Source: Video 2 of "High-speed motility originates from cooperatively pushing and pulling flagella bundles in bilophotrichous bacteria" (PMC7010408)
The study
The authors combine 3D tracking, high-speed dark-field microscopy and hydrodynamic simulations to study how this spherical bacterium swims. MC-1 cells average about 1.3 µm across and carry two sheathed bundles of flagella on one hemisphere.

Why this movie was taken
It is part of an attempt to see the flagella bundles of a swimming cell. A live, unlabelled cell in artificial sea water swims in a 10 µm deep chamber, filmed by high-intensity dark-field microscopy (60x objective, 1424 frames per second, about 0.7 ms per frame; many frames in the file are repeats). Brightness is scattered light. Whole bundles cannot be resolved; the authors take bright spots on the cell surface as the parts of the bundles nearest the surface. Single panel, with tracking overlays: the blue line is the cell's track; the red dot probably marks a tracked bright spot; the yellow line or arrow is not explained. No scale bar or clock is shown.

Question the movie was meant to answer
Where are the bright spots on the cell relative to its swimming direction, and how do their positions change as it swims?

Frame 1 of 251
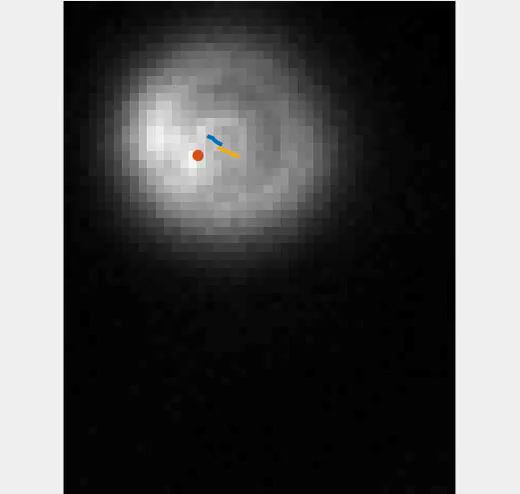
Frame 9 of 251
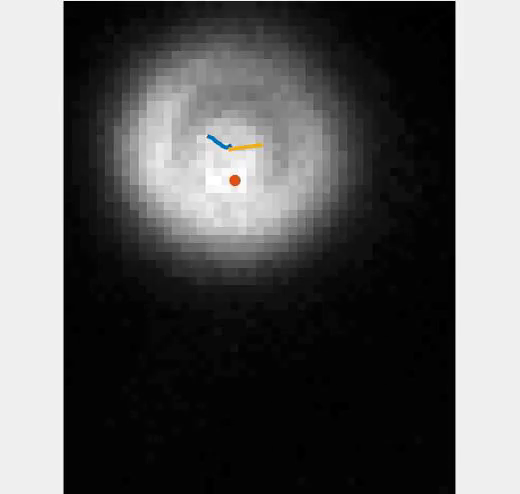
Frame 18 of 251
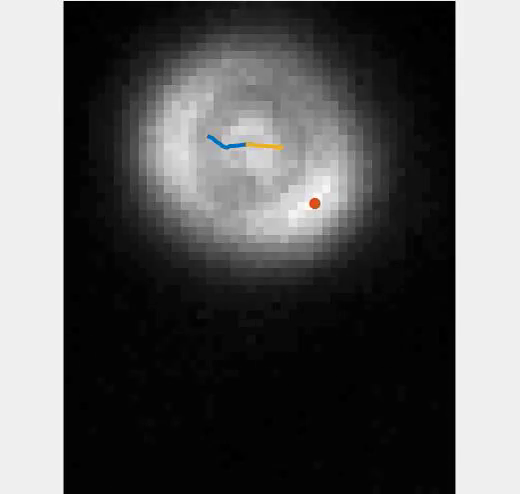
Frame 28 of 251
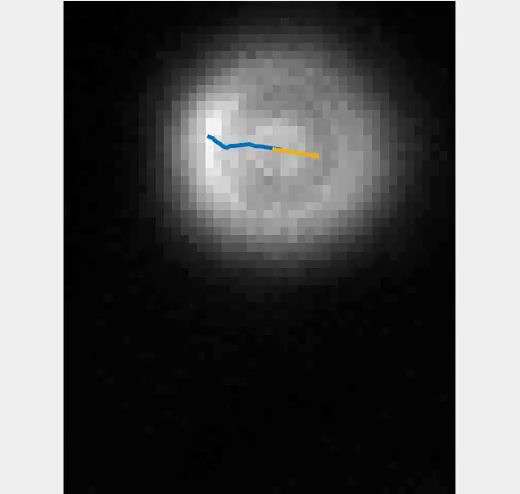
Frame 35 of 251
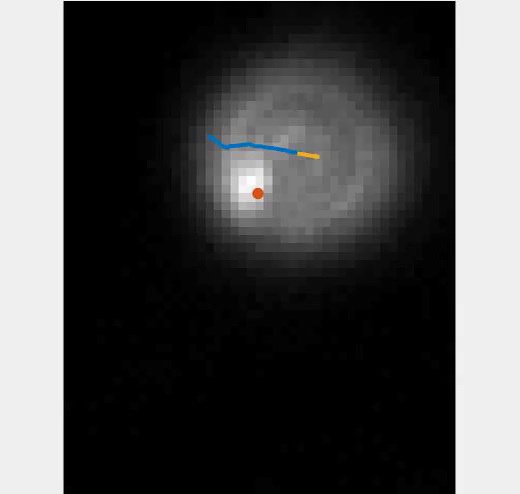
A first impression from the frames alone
The spot sequence repeats after about 163 file frames (roughly 53 ms), about twice the 27 ms bulge interval in the notes. Seen: matching frames about 160-166 apart gives nearly the same scatterer layout in the same image orientation. Spot inside the rear side (1 and 163); spot over the lower face (9 and 171); bright spot on the leading flank with an arc almost opposite (15-18 and 178); rear arc alone (22-28 and 185-192); compact trailing spot (35 and 199); spot just past the centre toward the front (43 and 206); spot at the leading upper rim (48-50 and 208-213); bulge below the body, then a compact rim spot (64-71 and about 230-234); spot drawn inward over the face (78-80 and 240); spot moving out toward the upper flank (86-93 and 249). The broad halo and its later loss recur at the same lag. The middle bulge (142-149) comes out on another side, so it is probably a different phase and not the same event. Inference: cell orientation and bundle arrangement return together about 19 times per second, so many apparent marker switches belong to a reproducible cycle. Only about half a cycle overlaps, and the times assume 117 distinct consecutive camera frames.

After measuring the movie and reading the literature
Bright-spot sequence repeats with each turn of helix
In the one cell filmed, the bright spots begin the same sequence again after about 53 thousandths of a second, the time of one turn of its corkscrew path, which the authors already report and draw in their figures.

What cannot be tested comes first. There is one cell with visible spots, one repeat of its cycle, and 41 pairs of images covering about half of it. Whether other cells repeat, or this one repeats again, cannot be learned from the files; Video 1 is the same recording.

Within that limit the first reader was right: the late part of the movie replays the early part. The file contains 117 distinct images among 251 frames, so 163 file frames are about 76 camera images, or 53.4 ms at 1424 fps. After centring each image and removing its radial profile and the fixed rim brightness, the autocorrelation is highest at lag 76: 0.53 here, 0.54 in Video 1 without markers. It is negative near 27 ms and near zero near 13 ms. All 41 pairs are positively correlated and 35 of 41 frames find their best match at lag 73-79. Other alignments reach at most 0.10, and rotating the second pass weakens the match. The authors' red marker returns within 3 pixels in 28 of 31 pairs. Halo width and path velocity repeat at lag 76-77. Paired frames look alike.

Several measurements pull the other way. In 5 of 41 pairs the marker is drawn only once. Its angle is offset by a median 13 degrees. Depth repeats almost perfectly, and when everything following halo width is regressed out, the peak falls to 0.46, only 23 of 41 frames keep their best match, and a second value of 0.39 appears near 65 ms. Defocus therefore contributes, though it does not account for the whole repeat.

The simplest biology is that body, depth and flagellar bundles return together at each turn of the large helix. The joint return is seen; that the spots are bundles, that the body turns exactly once per helix turn, and that bundle motion causes the helix are untested here.

The paper already reports all this. Figure 4 gives 52 ms for this cell's helix and draws the spot tracks as a first and an unfinished second period. Figure 3C-D compares the bulge at 24 and 78 ms. The text states that the spots have the same periodicity as the helical track over 1.6 periods. Three searches found no closer independent report; the two-flagella simulation I read in part does not treat this repeat. What remains new is a statistic.

Verdict: correct observation, correct reading for this cell, already in the source paper. Low interest.

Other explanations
1) Fixed rim or illumination asymmetry. Against: peak survives subtraction of the time-mean image, and the marker repeats. About 2%.
2) Depth/defocus cycle alone. For: halo width correlates 0.99 at the lag, and regressing it out lowers the peak to 0.46 with 23 of 41 best lags. Against: the peak stays the largest value over lags 10-92, and markers repeat. About 6% as sole cause; certain as a component, since depth is part of the helix.
3) True cycle at 27 or 13 ms. Against: near-zero or negative correlations at these lags. For a minor faster rhythm: the secondary value at lag 92, 16 images after the main one, is near the 14.4 ms small helix the paper gives for another cell; inference only. Below 3% as the main cycle.
4) Duplicated or spliced footage. Against: matched images differ in path position, halo and detail. Below 1%.
5) Chance resemblance. Against: 0.53 against null maximum 0.10. For: a single repeat. About 2%.

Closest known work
PMC7010408 (source; opened): same cell, repeat, period (52 against 53.4 ms) and inference. Nothing new is left but a statistic for the repeat. PMC6356978 (opened by keyword passages): simulation of a swimmer with two rotating flagella for MO-1/MC-1; body counter-rotates, path in bulk is straight, no spot measurements. PMC5711944 and PMC7987682 (search abstracts only): push/pull/coil modes in Pseudomonas putida; simulated single-flagellum magnetotactic bacteria. Neither concerns this repeat.

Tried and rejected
Cycle at 27 or 13 ms: no peak. Defocus alone: peak survives radial subtraction, and in weaker form cubic regression on halo width. Rotated repeat: best at 0 degrees. Overlay as cause: same lag in Video 1, which has no markers. A pixelwise alignment of the main movie and Video 1 failed because array sizes differed, and was not used.

